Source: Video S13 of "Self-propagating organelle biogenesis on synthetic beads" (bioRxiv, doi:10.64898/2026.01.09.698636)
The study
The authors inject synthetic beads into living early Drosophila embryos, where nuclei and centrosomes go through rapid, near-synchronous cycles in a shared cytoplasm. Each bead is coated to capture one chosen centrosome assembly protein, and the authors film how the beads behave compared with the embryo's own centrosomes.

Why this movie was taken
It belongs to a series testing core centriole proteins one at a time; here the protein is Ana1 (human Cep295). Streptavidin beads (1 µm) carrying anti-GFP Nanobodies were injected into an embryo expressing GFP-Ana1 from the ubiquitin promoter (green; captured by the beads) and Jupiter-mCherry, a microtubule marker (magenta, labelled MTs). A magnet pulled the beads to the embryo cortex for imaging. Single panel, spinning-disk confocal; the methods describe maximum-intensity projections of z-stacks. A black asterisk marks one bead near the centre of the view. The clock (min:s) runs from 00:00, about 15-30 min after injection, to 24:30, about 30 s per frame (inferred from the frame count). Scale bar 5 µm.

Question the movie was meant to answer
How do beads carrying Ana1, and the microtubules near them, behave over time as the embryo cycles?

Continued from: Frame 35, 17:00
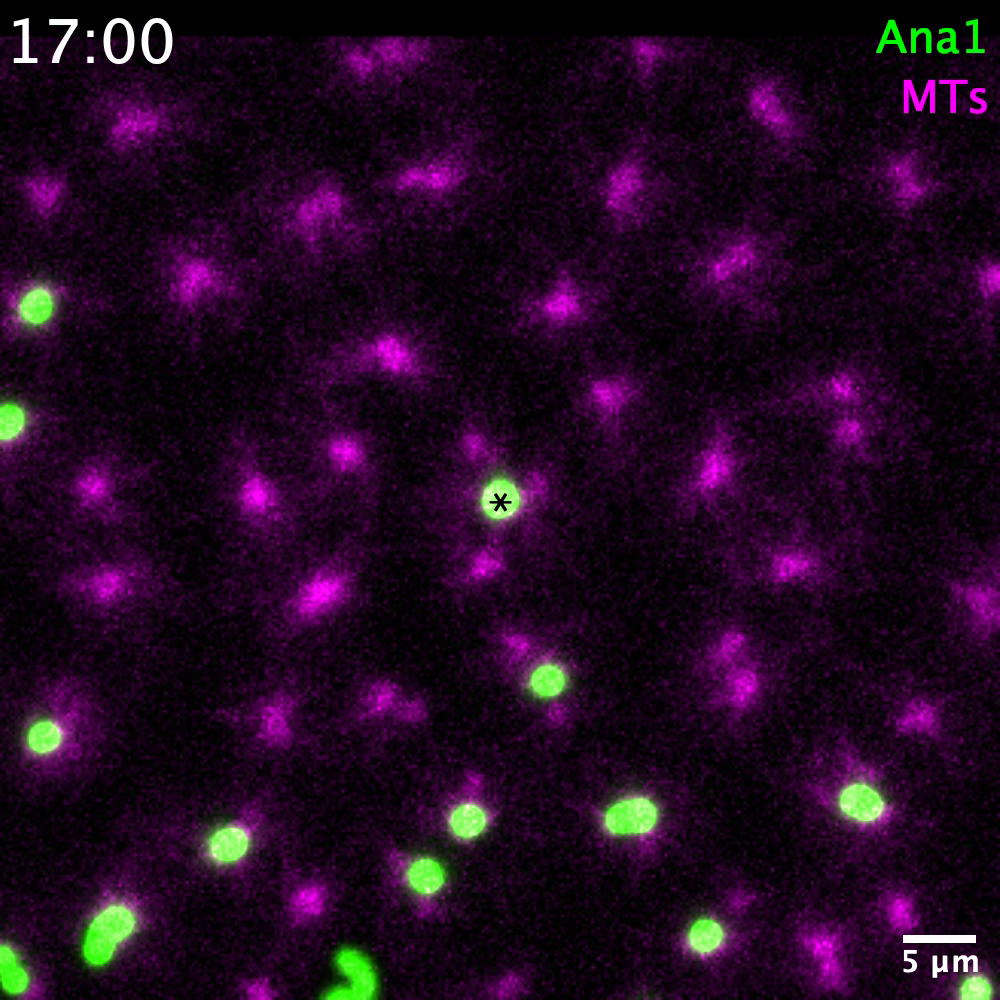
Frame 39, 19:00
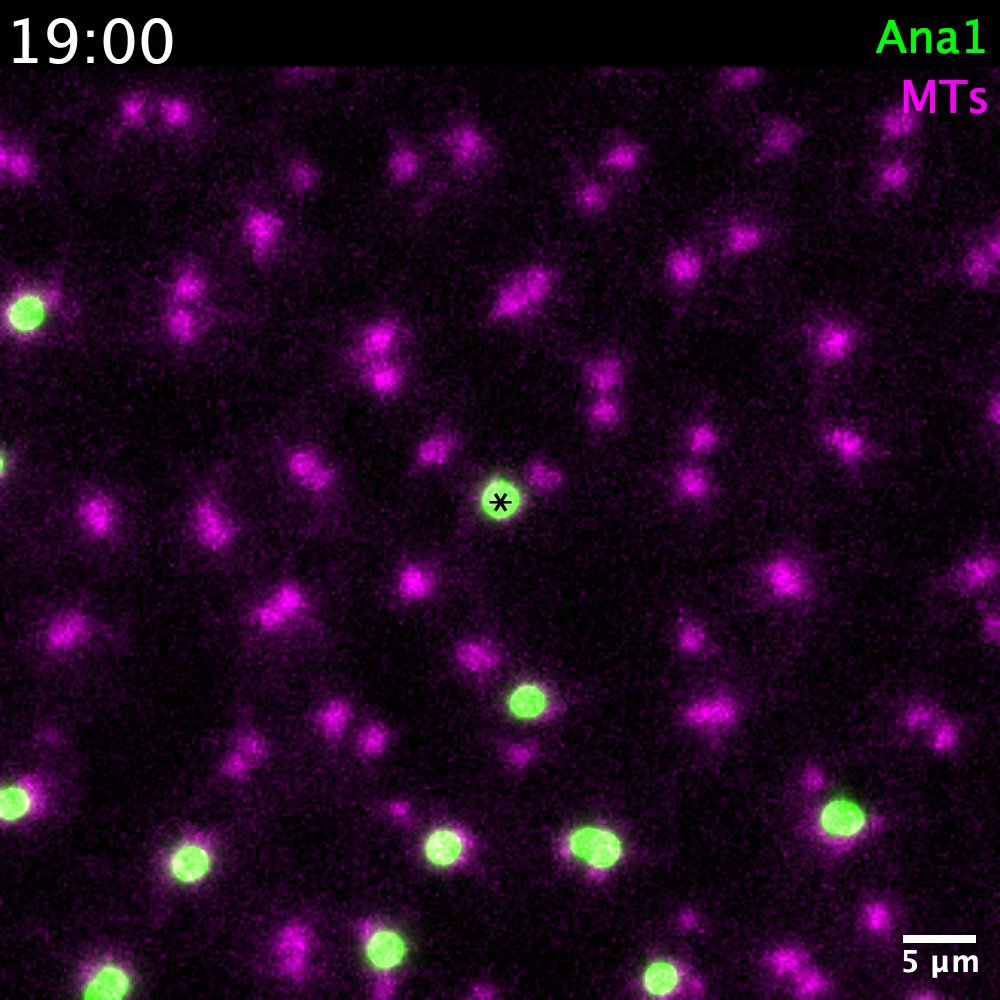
The embryo enters early interphase and most centrosomes resolve into pairs, but they separate slowly: many are only about 2.5-4.5 µm apart two minutes after the central spindles vanished, against 5.5-8 µm at 10:30. Others remain elongated or single. This fits a slower late syncytial cycle, although tighter packing may also limit spreading.

The Ana1 beads keep releasing foci. At the asterisked bead, the lower focus moves from about 4.6 to 8 µm away and strengthens, while the upper reaches 5.6 µm and the right-hand one only 3.4 µm. The right-hand double bead also sheds a focus from 18:00. Both foci of the bead below also move out, by about 1.5 µm each. Microtubule gain after departure shows these foci can sustain nucleation independently of the bead. The bead below's upper focus, like the asterisked bead's upper one, now looks elongated, a further hint of duplication.

The two recently parted beads reach about 8 µm, but uneven downward drift may contribute; neighbouring beads shift 2-4 µm relative to the centred bead over the interval, so part of each outward move may also be drift. That drift carries the bare chain from view, removing the useful comparison.

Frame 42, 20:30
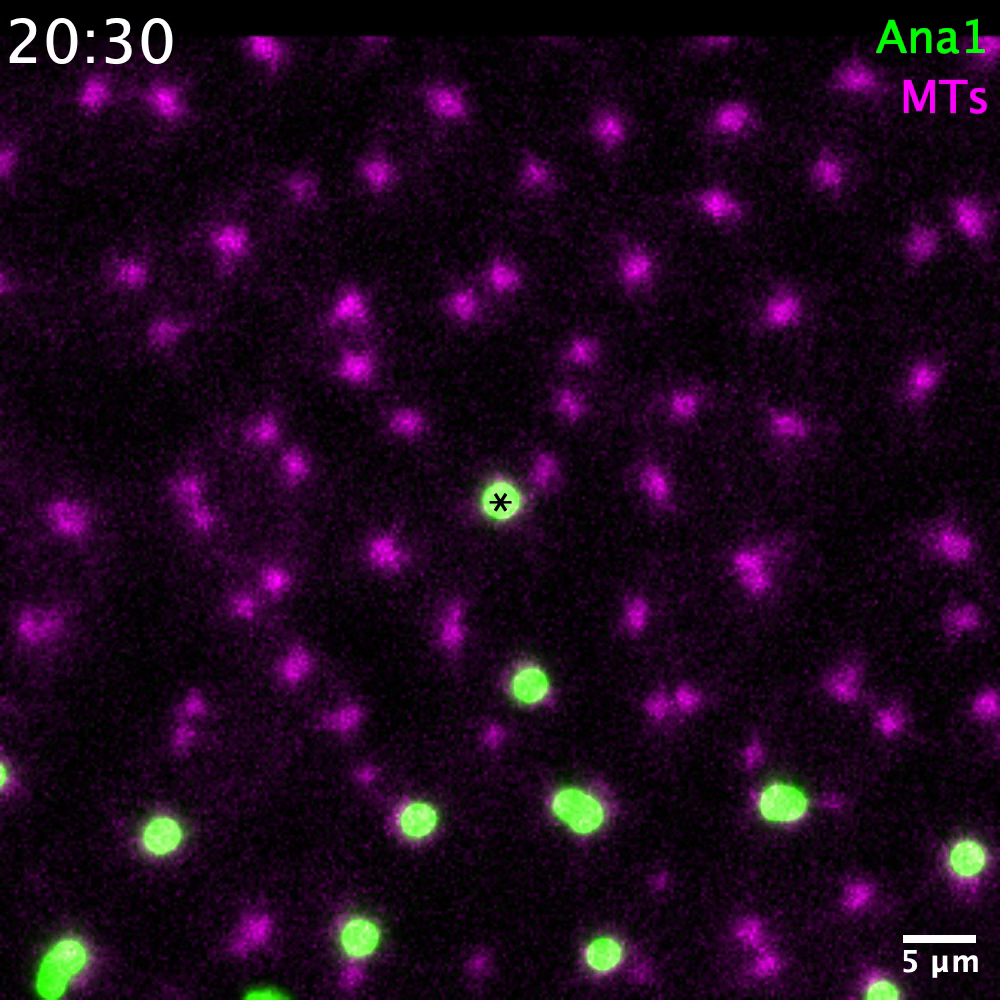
The embryo is still in interphase, its centrosome pairs spreading slowly around daughter nuclei while their microtubules weaken. Pairs widen from about 2.5-4.5 to mostly 3-7 µm, and several elongated asters resolve into two foci. They have still not matched 10:30, although more time has passed since the central spindles vanished, so this cycle is running slower. The dimmer foci repeat the dip that preceded recovery in earlier cycles.

Ana1 beads weaken too. Most halos thin, but the double bead at lower right leaves a small, faint second focus about 3 µm away, while its first moves from 3.4 to 4 µm. An embryonic centrosome pair lies just beyond, so bead foci and nucleus are now close neighbours.

The asterisked bead's upper focus reaches about 8.4 µm, but nearby centrosomes shift similarly, so the bead's own movement explains much of this, and perhaps some earlier "release". Its right-hand focus stays with it at under 4 µm, probably tethered. The upper focus has not split, and the bead below's upper focus remains elongated. The last of the older bead-derived foci, single for two cycles, does split into a doublet by 20:30, so duplication of such foci is common but variably delayed.

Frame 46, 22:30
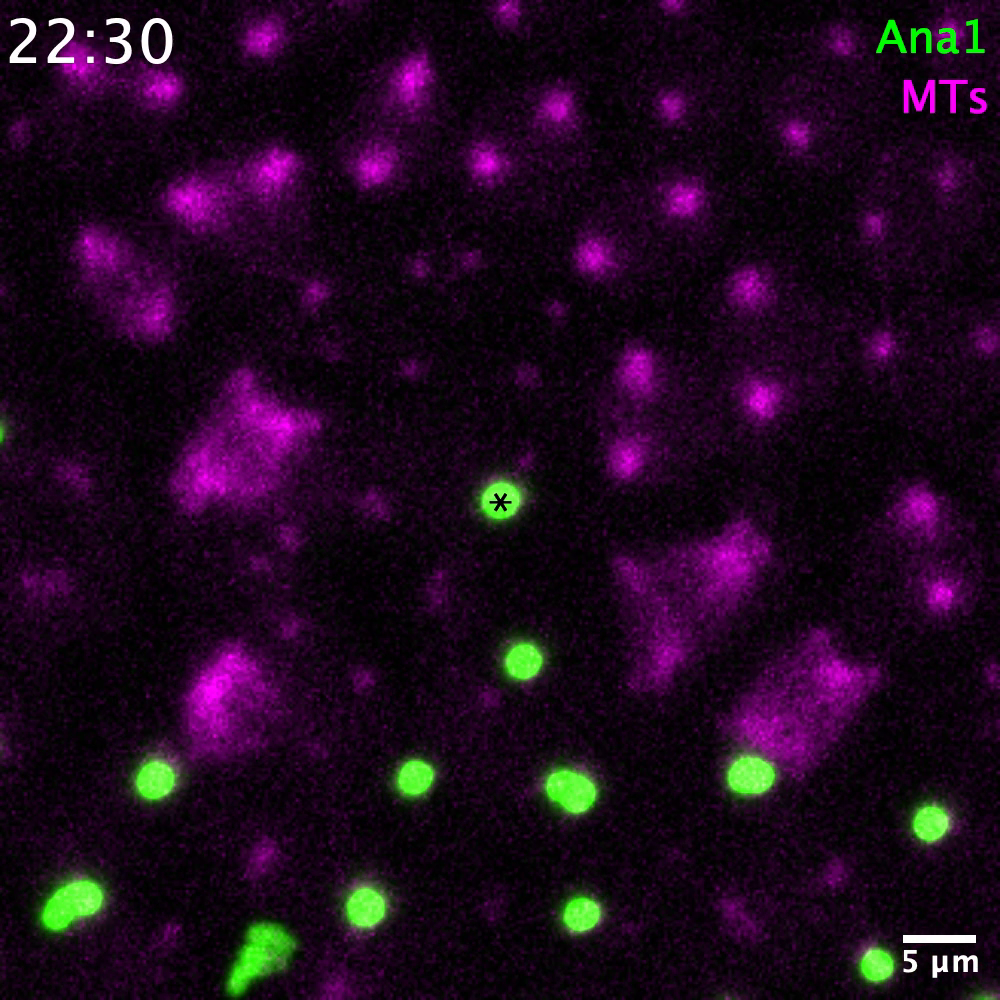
The embryo enters mitosis again, about 9.5-10 min after the last entry, confirming a longer cycle. Asters dim until 21:30 while Jupiter haze gathers in a few nuclear regions; by 22:30 it fills them, probably as envelopes open. Nuclei in the lower half lead while those above still show mainly paired foci, consistent with a mitotic wave.

Several early spindles are abnormal, and bead-derived foci supply their extra corners. In the upper-left four-cornered one, one close doublet descends from a polar aster and the other from a free aster that left the asterisked bead's aster in the first cycle. The lower-right one joins an embryonic pair to the two foci recently released by the double bead, one on each side of it. In the triangular one, two corners are the doubled focus from the old bead cluster. These foci brighten as the nuclei open, whereas free ones fade, so they behave as working spindle poles when chromatin is near.

Ana1 beads keep thin rims or none, despite strong Ana1. The asterisked bead's right-hand focus fades but stays about 3 µm away. At lower left, one spindle is dense beside a close centrosome pair and hazy opposite. The double bead touches its four-cornered spindle, whose broad end lies between the bead's two foci. The bare chain returns to view still bare.

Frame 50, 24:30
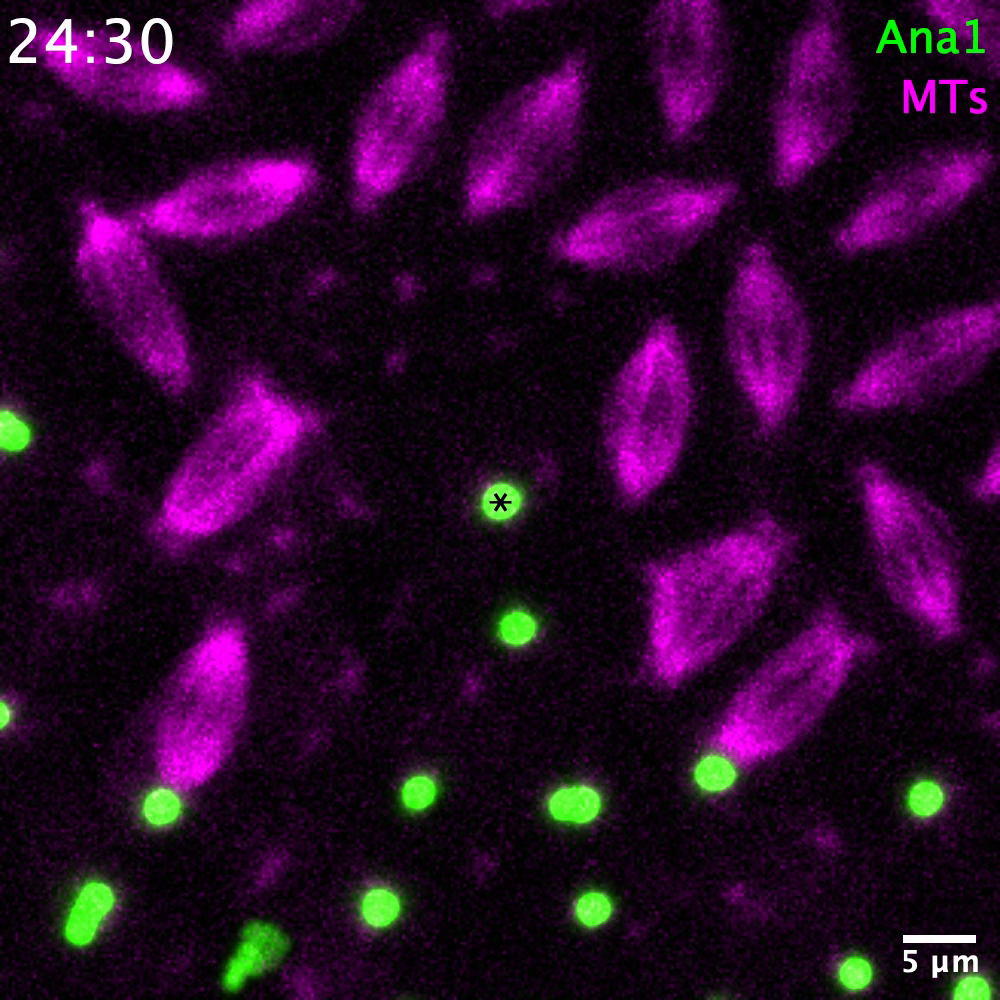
The embryo's mitotic wave completes, and its spindles mature to a metaphase-like state. Upper nuclei, mostly paired foci at 22:30, all hold tapered spindles by 23:30, many with dark interiors where chromosomes probably sit. None has entered anaphase by the end.

Ana1 beads now sit at spindle poles. From 23:00 the broad end of the double bead's four-cornered spindle narrows onto it, and the bead follows the pole by about 2.5 µm while neighbours move differently. The two corners that merge there began as foci released by this bead, so they, rather than the bead surface, may be doing the focusing. At lower left, the nucleus with close centrosomes on one side extends its hazy opposite end to another bead by 24:00, becoming bipolar. No separate focus is visible there, so the bead may itself anchor or focus chromatin-dependent microtubules, although motor-focused poles could have captured it, or a hidden centrosome may help.

The asterisked and other isolated beads keep faint rims, so any bead activity in mitosis is confined to beads beside chromatin, where spindle microtubules cannot be told from the bead's own. Extra corners partly merge, leaving one wedge-shaped spindle and two split poles.

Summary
The syncytial embryo cycles its centrosomes through a shared cytoplasm, and Ana1 beads follow part of that cycle. Spindles mature from 04:00-04:30, from 12:30-13:00 and again from 22:30. Anaphase and telophase follow at 06:00-07:30 and 14:30-15:30. Central spindles vanish by about 01:00, 08:30 and 17:00, and centrosomes then pair and separate. Entry intervals lengthen from about 8.5 to 9.5-10 min.

Bead microtubules begin to rise at mitotic exit and are strongest in early interphase (about 01:30, 09:30 and, more weakly, 16:00-20:00). They condense into foci, several of which move off the beads, while some clusters break apart, consistent with microtubule-based forces and often with drift. Beads fade to thin rims before mitotic entry, as nucleus-associated centrosomes recover. Free asters also dim in mitosis, so this weakness is not peculiar to beads.

Foci released by beads in the first cycle can be followed. The two that flank the asterisked bead become doublets by 09:00, and three others one cycle later, between 16:30 and 20:30. In the last mitosis, bead-derived foci supply extra corners of abnormal spindles, and two beads sit at spindle poles. Ana1 looks strong throughout, but its display is saturated, so modest changes could be missed.

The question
The movie largely answers this. Many Ana1 beads carry microtubules whose strength recurs with the cycle: aster at 00:00, thin rim at 04:30, lopsided aster at 09:00, foci around the bead at 17:00, rim again at 24:30. They also release microtubule-organising foci (01:30-02:30, 09:30-10:30, 16:00-20:30), some of which later double in time with the embryo's centrosomes and join spindles. Activity is uneven: the asterisked bead lost its aster at 07:00, and one chain stayed bare whenever visible.

It does not show whether Ana1 itself triggers nucleation, or directly what the foci contain; no separate centriole or scaffold marker and no control beads are present here. In a companion movie, beads carrying Plk4 mostly lack asters, so the bead and Nanobody alone are unlikely to explain them.

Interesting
1. Foci leave the beads and some duplicate. Duplication, and three foci at once around the asterisked bead at 17:00, favour centrosome-like particles assembled at the bead over shed scaffold or one captured centriole. In a companion movie, foci around Asl beads carry Asl dots. I am confident of departure and doubling, less so of content. Imaging Sas-6 or Asl with Spd-2 or Cnn, plus electron microscopy, would test it.

2. Beads fade before spindles form, then recover from exit. In other work, centrosomal Polo and Spd-2 also peak in S phase and decline before nuclear envelope breakdown, and Ana1 is proposed to help generate that Polo pulse [PMC9156973]. The pattern is solid; the cause is open, since tubulin competition or nuclear proximity could contribute. Beads with Ana1 unable to recruit Polo, nucleus-free extracts and local Ran perturbation could separate these.

3. Bead-derived foci act as spindle poles once beside chromatin, making triangular or four-cornered spindles at 22:30, and one broad end closes onto its bead between that bead's own foci. The tracing is fairly secure. Whether the bead surface itself focuses microtubules is less clear, because a Plk4 bead also sits at a pole in its companion movie. A centriole marker and dynein inhibition would help.

